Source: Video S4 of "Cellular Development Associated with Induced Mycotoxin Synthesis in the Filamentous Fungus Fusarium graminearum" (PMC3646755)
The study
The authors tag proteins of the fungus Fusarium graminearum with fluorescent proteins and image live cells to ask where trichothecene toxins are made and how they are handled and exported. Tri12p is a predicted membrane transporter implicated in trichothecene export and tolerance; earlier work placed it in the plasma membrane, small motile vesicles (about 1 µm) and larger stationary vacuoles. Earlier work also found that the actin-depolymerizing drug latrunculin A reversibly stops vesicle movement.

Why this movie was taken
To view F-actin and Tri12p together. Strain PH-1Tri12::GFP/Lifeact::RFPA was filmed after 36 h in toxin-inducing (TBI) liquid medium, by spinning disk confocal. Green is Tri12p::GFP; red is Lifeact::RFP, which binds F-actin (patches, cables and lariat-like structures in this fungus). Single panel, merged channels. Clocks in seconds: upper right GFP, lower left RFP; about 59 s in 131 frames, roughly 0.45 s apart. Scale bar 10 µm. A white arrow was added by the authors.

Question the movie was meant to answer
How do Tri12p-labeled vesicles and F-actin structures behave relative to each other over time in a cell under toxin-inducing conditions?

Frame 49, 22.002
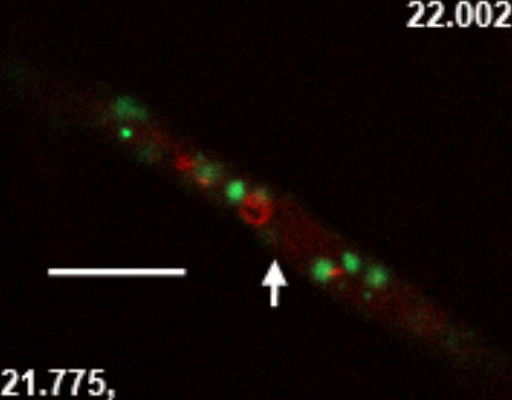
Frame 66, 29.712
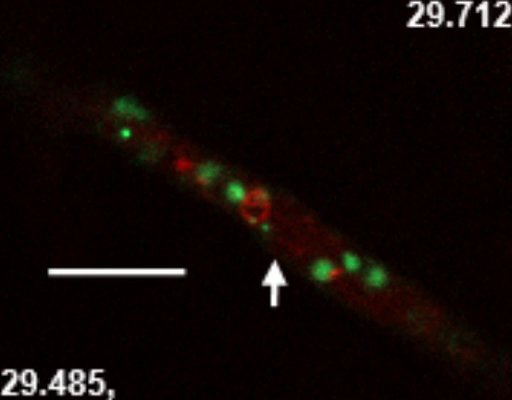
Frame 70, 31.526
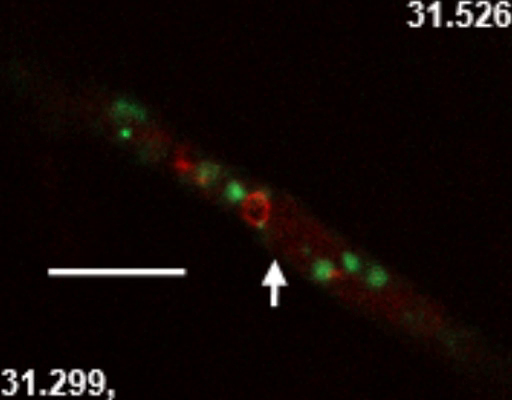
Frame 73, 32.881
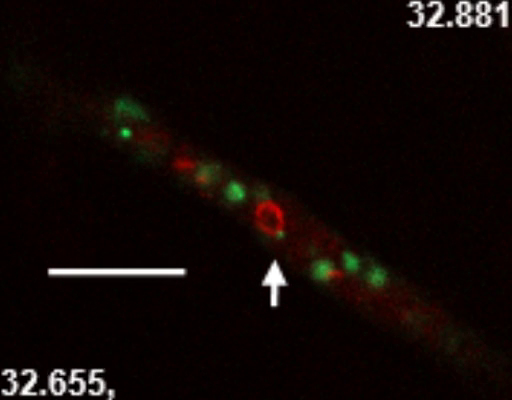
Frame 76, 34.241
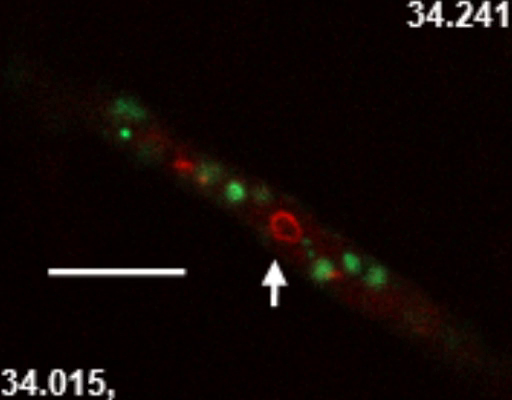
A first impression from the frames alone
Small vesicle traffic switches to a second lateral lane after a vesicle slides around the ring. Seen: until about 45 s the small vesicles between ring and parked group use one side of the hypha and wait near the parked vesicle carrying the bar. At about 45-47 s a vesicle moves around the ring's front rim to the other side. It and the last punctum (58.7-59.2 s) then lie roughly 1.2-1.4 µm away across the hypha, and the waiting place becomes the neighbouring parked vesicle. Inference: at least two tracks may run here, with the ring acting as a transfer point between them. The choice of lane would then decide which large compartment a vesicle meets.

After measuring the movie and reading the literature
One tiny vesicle drifts across a fungal cell
In one filament of a toxin-making fungus, a single small transporter-carrying vesicle left the edge of an actin ring and drifted about 1.8 micrometres across the cell in 8 seconds; vesicles were then seen only on the far side of that short stretch, but too few passed to show two fixed lanes or a switch.

What cannot be tested comes first: no track is visible at the crossing, there is no microtubule label, and the movie appears to be a single plane. The cause of the event is therefore open.

The movie shows a hypha with an actin ring, three parked Tri12p bodies further along, and small vesicles shuttling between. The first reader proposed that this traffic changes lane at about 45 s, with the ring as transfer point.

The side difference is in the pixels. Against still reference bodies, bright corridor vesicles before frame 95 lie on the arrow side (median +0.45 µm, 50 detections); later ones reach -1.57 µm (23 detections). In 0 of 131 frames are both sides of the corridor occupied, a point in the reader's favour. But the far side has only three appearances, one of them a dim single frame, and the corridor was empty for about the first 40 frames.

One vesicle, 1 of 1 that could be followed across, leaves the front rim and crosses 1.8 µm in 8 s, not 2 s, at a steady 0.22 µm/s. It drifts at the same rate before and after an axial jump, and about 45% of the crossing is more than 1 µm from the rim. A simulated random walk moves as far in 2.6% of runs and as far and as straight in 0.5%, so directed drift is favoured, though the stretch was chosen after viewing. One earlier pause also drifted toward the same side; two other pauses did not. The ring barely follows. The last vesicle is first seen already on the far side, so no second ring transfer is shown.

In Video S3, same strain, both flanks of one large body are occupied in 71 of 131 frames, fixed buds included. Neither S2 nor S3 offers the same geometry, so repetition is untested: 0 of 2 shown.

The paper describes ring contact, lariat co-translocation, and bidirectional and oscillating vesicles; Figure 4Q-T shows one still. It does not describe sideways drift. Track changing by actin-driven cargo is known in vitro (PMC5461480).

My reading, inferred: random shuttling plus one slow sideways displacement, perhaps on a filament that itself moves. That is a small new detail of known behaviour, seen once. A ring that directs vesicles between lanes is unlikely on this evidence. A three-dimensional recording with microtubules and a brighter cable label would decide.

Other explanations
Probabilities are exclusive of the 70% above.
1. Two fixed tracks with the ring as transfer point (first reader), about 10%. For: sharp before/after difference, start at the rim, 0 of 131 frames with both corridor sides occupied. Against: gradual drift; about 45% of it more than 1 µm from the rim; 1 transfer only; the frame 130-131 punctum is first seen already on the upper side, with no rim step.
2. Focus: vesicles entering and leaving a single plane create the apparent exclusive sides, about 15%. For: sudden dim appearances (frames 111, 130), empty first 40 frames. Against: the crosser stays bright (contrast 22-34 in frames 103-120), so the crossing itself is not this.
3. Vesicle and ring mechanically linked, about 5%. For: the ring centre shifts to W about -0.5 µm at frames 113-115. Against: ring and vesicle lateral positions correlate weakly (r 0.21 for frames 95-112, 0.46 if frame 113 is included; ring net -0.20 or -0.48 µm against vesicle -1.8).
Stage drift, bleaching and noise are excluded for the crossing: parked bodies still, green frame mean falls about 24%, off-cell peak maximum 6.2 against about 30-40.

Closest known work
Nearest: PMC3646755 (opened): same movie, vesicle-ring contact, oscillating and bidirectional vesicles; left as new is only the measured 8 s sideways drift of 1 vesicle. PMC5461480 (opened, passages): myosin Va liposomes at actin intersections in vitro, 62% straight and 33% turn; same idea of changing track, but a resolved crossing, not a slow drift. PMC4148197 (opened, passages): bidirectional early-endosome motion on hyphal microtubules; same shuttling, other cargo and track. Seen in search only, not opened: PMC5482975 (vesicles moving in 3D around microtubules past obstacles), PMC13015778 (cargo co-migrating with moving microtubules), PMC4860496 (Lifeact cables in Aspergillus).

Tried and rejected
Threshold ring segmentation shrank with bleaching; replaced by a circle fit. Frame 94 to 95: the crosser before frame 95 is not safely identified, because two puncta merge and one would need a 1.65 µm jump; so its earlier history is not claimed. Frames 77-83 (slope -0.37 µm/s) has two neighbouring puncta and may mix them; not used. Dim lower-corridor signal after frame 101 not claimed. Persistent early upper spot at L about 58 px is thought to be halo of a parked body. S3 lateral kymographs too crowded to score switches. My first draft called the paused-vesicle drift general and counted downstream traffic as evidence against a corridor switch; both are withdrawn.

